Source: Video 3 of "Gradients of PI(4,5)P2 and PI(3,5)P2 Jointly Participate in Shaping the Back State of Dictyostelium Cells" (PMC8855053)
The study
The authors tagged over 50 pleckstrin homology (PH) domain proteins of unknown function with GFP and screened them by microscopy in Dictyostelium for asymmetric localization. They then studied one of them, Teep1, asking where it is in the cell and what determines its localization.

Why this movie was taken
It is part of the basic description of Teep1. A wild-type (label "WT") differentiated cell expressing Teep1-GFP (green, showing where the Teep1 protein is) is given the chemoattractant cAMP (1 µM), added globally rather than as a gradient. The caption puts the addition at 0:42 on the printed clock, so earlier frames are before stimulation. No actin-disrupting drug is mentioned for this movie; a separate movie uses Latrunculin A. Single panel, one colour, Zeiss 880 inverted microscope. One frame every 6 s, 18 frames, clock 00:00 to 01:42 (min:s). Scale bar 5 µm.

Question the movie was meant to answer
Does the distribution of Teep1-GFP within the cell change after cAMP is added, and if so, how and over what time?

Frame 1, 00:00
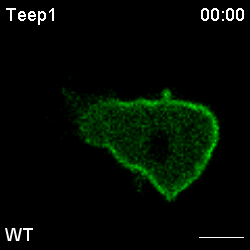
A differentiated Dictyostelium cell reads extracellular cAMP through surface receptors and G proteins. From other work, these activate Ras and PI3K, which makes PIP3 and drives actin assembly at the front, while proteins such as PTEN and myosin II favour the rear and sides. Because many PH domains bind phosphoinositides, Teep1 might follow such lipids, though its own ligand is not established here. A global cAMP dose gives no direction and briefly activates front-type signalling around the whole periphery, so it tests whether Teep1 joins the membrane, leaves it, or ignores the signal.

Before stimulation, the cell is already polarized and holds Teep1 on most of its membrane or cortex: Teep1-GFP forms a nearly continuous rim around the broad, rounded body, the pointed corner and a small knob-like projection. A weaker pool fills the cytosol, sparing a dark area that is probably the nucleus or a vacuole. At the opposite, ragged end the rim fades to cytosolic level. This is probably a pseudopod that excludes Teep1, which would make it a back-and-side protein, but one frame shows no direction of travel, and a thin, sloping edge could also blur the rim there.

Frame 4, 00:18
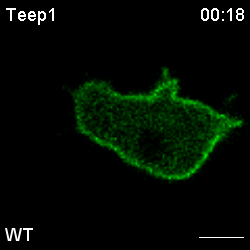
The cell is remodelling its surface on its own, before cAMP arrives, and Teep1 stays mostly on the membrane or cortex throughout. The small knob grows within seconds into a pointed projection and then a broader one with a thin tip, with Teep1 still along its flanks. The cell draws in the opposite pointed corner and rounds it off, while the formerly smooth broad end pushes out a spike of about 2.5 µm, mostly in the last 6 s. Local bursts of actin assembly probably drive the outgrowths and myosin II the retraction, though neither is labelled.

The cell also lets its ragged end lapse: by 00:12 the faint fringe there has drawn in by about 1 µm, and a Teep1 rim now closes over the edge it leaves. This fits a Teep1-poor pseudopod that stalls and then regains Teep1, which supports the back-and-side idea, although a thin fringe leaving the focal plane would look similar. Teep1 looks less sharply rimmed where the new spike emerges, which could be partial loss from a fresh protrusion or just thin, folded membrane. The cytosolic pool shows no clear change, so a cAMP response must exceed these local fluctuations.

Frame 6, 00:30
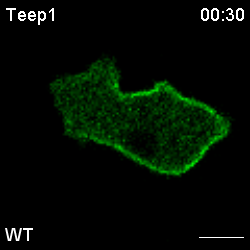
The cell has committed to one front, and Teep1 is low along its edge while remaining on the sides and rear. The ragged end advances by roughly 2.5 µm as a broad, two-lobed pseudopod. One lobe leads by 00:24, when the adjoining edge still carries a rim; most of that edge surges forward in the last 6 s and drops to near cytosolic level. The rim resumes on both flanks, including the notch at the pseudopod's base. The cell meanwhile collapses its flank projection to a low, Teep1-lined bump and shortens its opposite tip, probably by myosin II contraction.

This adds to the back-and-side reading: the rim fades as the edge advances. Spontaneous Ras/PI3K activity may release Teep1 by changing its binding site, but fast-added membrane could dilute it, and a sloping edge could blur the rim. The rimmed flank projection suggests protruding alone does not immediately displace Teep1. cAMP is still absent, so this redistribution is self-generated.

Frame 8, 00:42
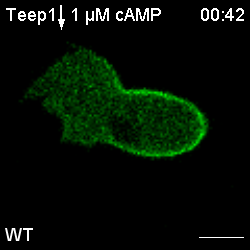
The cell is now crawling, with Teep1 low at its front and concentrated at its rear and sides, which strengthens the back-and-side reading. The pseudopod fans out and sends its leading tip forward about 3 µm, while the rear follows by about 2.5 µm and the dark organelle region shifts forward. By 00:36 the rear has lost its flank bump and corners and become a smooth, Teep1-lined dome. Myosin II contraction probably rounds it and drives cytoplasm forward.

At 00:36 the pseudopod still carries a rim on one flank and a faint one on part of its front. By 00:42 the faint front rim has weakened further, but the flank keeps its Teep1: its rim is as bright as before and stands out less because the cytosol behind it has brightened. Teep1 is therefore missing mainly from the advancing edge, not from the whole pseudopod.

cAMP is marked as arriving only now. Cytosolic Teep1 is already about a quarter brighter than at 00:36, but the rear rim is slightly brighter too, so release from the rear is not visible yet. A small change of focal plane could raise both, and release from the front could add to the cytosol. This polarized state is the baseline.

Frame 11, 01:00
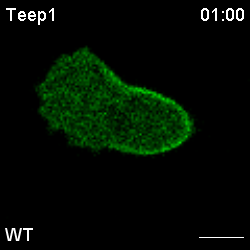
Global cAMP makes the cell release Teep1 from its rear and sides into the cytosol, then recruit it back: a fast, transient response. By 00:48 the strong rim has almost vanished, including on the pseudopod flank that kept it until now. The cytosol is brighter by about two thirds in the rear half and a third in the front half, as expected if existing protein detached rather than bleached. The rear outline and dark organelle region persist, so a focus shift alone is an unlikely explanation. A patchy rim is returning by 00:54, clearest on one flank and not yet at the rear pole. By 01:00 Teep1 again lines the rear and both flanks, with the pole still weaker than before, while the cytosol has dimmed.

Receptors probably switch on Ras/PI3K signalling around the whole membrane. In other work uniform cAMP transiently lowers PI(4,5)P2 and detaches the rear protein PTEN (PMC10933043); Teep1 may lose its binding site in the same way. The front stays Teep1-poor, so polarity survives the global pulse.

The cell also stops crawling: its rear, which had been advancing more than 1 µm per frame, slows by 00:48, stands still until 00:54 and then creeps inward. Its leading tip thins to a filament at 00:54 and is gone by 01:00, leaving the cell nearly 3 µm shorter, about 2 µm without the tip. This fits the freeze and 'cringe' that follow uniform chemoattractant in other work (PMC3701696).

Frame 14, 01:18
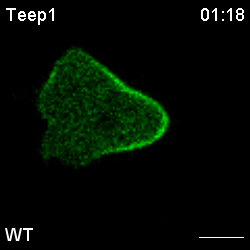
The cell finishes reloading its rear and sides with Teep1 while cAMP is presumably still present, so the response ends by itself rather than because the stimulus is lost. Receptor-level adaptation is one explanation; a self-terminating pulse of an excitable Ras network is another proposed in other work (PMC10933043). The flanks are back near their earlier strength by 01:06, and the rear pole catches up last, so that by 01:12–01:18 the rim is continuous and slightly brighter than before cAMP. The cytosol dims further, as expected if released protein rebinds. Concentration of the rim at the narrowing rear could add to this brightness.

The cell also resumes rear retraction: its rear moves forward about 2.7 µm, probably through myosin II contraction, while the front makes little net progress. Its leading edge advances nearly 1 µm by 01:06, then falls back, and one side of the front pushes out sideways. The cell thus becomes a short, broad wedge.

By 01:18 the other front lobe has smoothed, and Teep1 forms a faint rim along part of its edge, whereas the spreading lobe stays Teep1-poor. Front activity has probably shifted between lobes, letting Teep1 rebind where protrusion stalls, though a steeper edge could also sharpen that rim.

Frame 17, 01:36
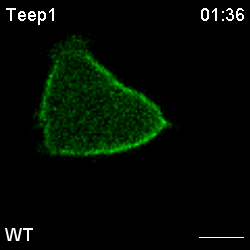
The cell shuts down its old front and starts a new one to the side, and Teep1 follows the switch. By 01:24–01:30 both lobes have smoothed, and the one that was spreading has drawn back by about 1 µm. Teep1 lines these edges until its rim nearly encircles the cell. Front signalling has probably lapsed there, letting Teep1 rebind, although a steeper edge could sharpen the rim. The rear rim dims by roughly a fifth from 01:18 to 01:30 as the front edge gains Teep1, which could be one limited pool spreading over more membrane, though the cytosol dims slightly too, so bleaching may contribute.

The cell then pushes a fuzzy pseudopod about 1.3 µm outward from the opposite front corner, almost entirely in the last 6 s. Teep1 is low along its edge, and the flanking rims break off at its base. This supports local exclusion from active protrusions, though a thin edge could look similar. In other work, secondary patches of Ras and PIP3 activity and renewed spreading follow the initial response to uniform stimulation (PMC3701696); that may be happening here.

The rear tip barely moves and narrows to a Teep1-lined point, with a faint thread beyond it from 01:24, probably held by adhesion.

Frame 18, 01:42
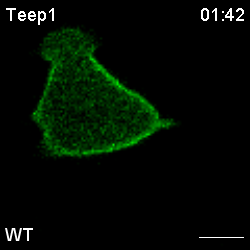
The cell builds its new front, and Teep1 stays out of its edge. The pseudopod advances nearly 1 µm and spreads from about 4 to 6 µm wide above a narrower neck, where both flanking rims stop abruptly. Cytosolic Teep1-GFP fills the pseudopod almost to its edge without forming a clear rim, so lack of protein cannot explain the gap and a thin edge is a less convincing explanation. Local front signalling probably prevents Teep1 from binding there, although dilution by new membrane remains possible.

The rear body pulls in by only about 0.5 µm and carries a thin, Teep1-containing tail. The tail reaches about 0.5 µm beyond the previous rear tip, so retraction alone cannot account for all of it. It is probably a retraction fibre still stuck to the surface that was too faint or out of focus before, fitting the thread seen there earlier, but a small outgrowth is possible. The old front pushes out a small, Teep1-lined point, while its neighbouring corner becomes fuzzy.

One minute after cAMP, Teep1 has therefore passed through brief global release and rebinding, and now again marks the rear and sides around a redirected front.

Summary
Teep1 cycles between the membrane or cortex and the cytosol, and this cell appears to bind it where front activity is low. Before cAMP, the cell lets a faint, Teep1-poor fringe lapse and holds Teep1 around most of its edge (00:00–00:18). It then builds a broad pseudopod whose advancing edge is low in Teep1, while the rear and sides keep it (00:30–00:42).

After cAMP is added at 00:42, the cell releases Teep1 from the rear and sides by 00:48, and its cytosol brightens. A patchy rim returns on one flank by 00:54, lines the rear and flanks by 01:00 and strengthens until 01:18, last at the rear pole. The cell also stops crawling (00:48–00:54) and shortens by nearly 3 µm by 01:00, including loss of its thin leading tip. Receptors probably activate Ras and PI3K around the whole membrane, removing Teep1's binding site until signalling ends; none of these was labelled.

The cell then lets its old front lapse, with Teep1 filling in there (01:18–01:30), and extends a new, Teep1-poor pseudopod from one corner (01:36–01:42).

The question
Yes: the cell briefly moves Teep1 from its rear and side membrane to the cytosol, then recruits it back. Rear rim brightness relative to the cytosol falls from about 2.3-fold at 00:42 to 1.1 at 00:48, then climbs to 1.4 at 00:54, 2.0 at 01:00 and 2.3 by 01:12. The released state therefore lasts about 6–12 s at this sampling. The movie answers this clearly for this cell, because opposite changes in rim and cytosol argue against bleaching. In the paper's Latrunculin A movie, a round cell does the same, losing its rim by 6 s and mostly regaining it by 30 s, so neither release nor return needs an intact actin cytoskeleton or a shape change. These are still single cells without a buffer-only control, and 6 s sampling may miss the true minimum. The mechanism is not shown. Later redistribution (01:24–01:42) could be spontaneous.

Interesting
First, Teep1 is low at self-generated fronts before cAMP and returns where protrusion stalls (00:12, 01:18–01:30). Local front signalling may block its binding, as uniform cAMP transiently lowers PI(4,5)P2 and detaches PTEN in other work (PMC10933043). Loss of PI(4,5)P2 alone looks insufficient: in another movie of this paper, bringing the phosphatase Inp54p, which removes that lipid, to the membrane of one wild-type cell leaves a weakened rim after more than 20 min. I am fairly confident of the pattern, less of the cause, since new or sloping membrane could dim the rim. Co-imaging with a membrane marker and PIP3 or active-Ras reporters, with and without PI3K inhibition, would test this.

Second, not every protrusion loses Teep1: the flank projection (00:18–00:30) and the small point on the old front (01:42) keep it, unlike broad pseudopods. These may lack Ras/PI3K activity, or be blebs or retraction structures. Confidence is low; imaging F-actin and PIP3 in three dimensions would distinguish them.

Third, Teep1 returns first to the rear and sides (00:54–01:00), so some polarity memory outlasts its release. In the round, Latrunculin-treated cell it returns almost evenly around the edge, as expected if that memory depends on an intact, polarized cytoskeleton, though that cell had no front to begin with. Confidence is moderate, from one cell of each kind. Imaging Teep1 with myosin II or PTEN through the pulse, in polarized and freshly rounded cells, would test what holds the memory.

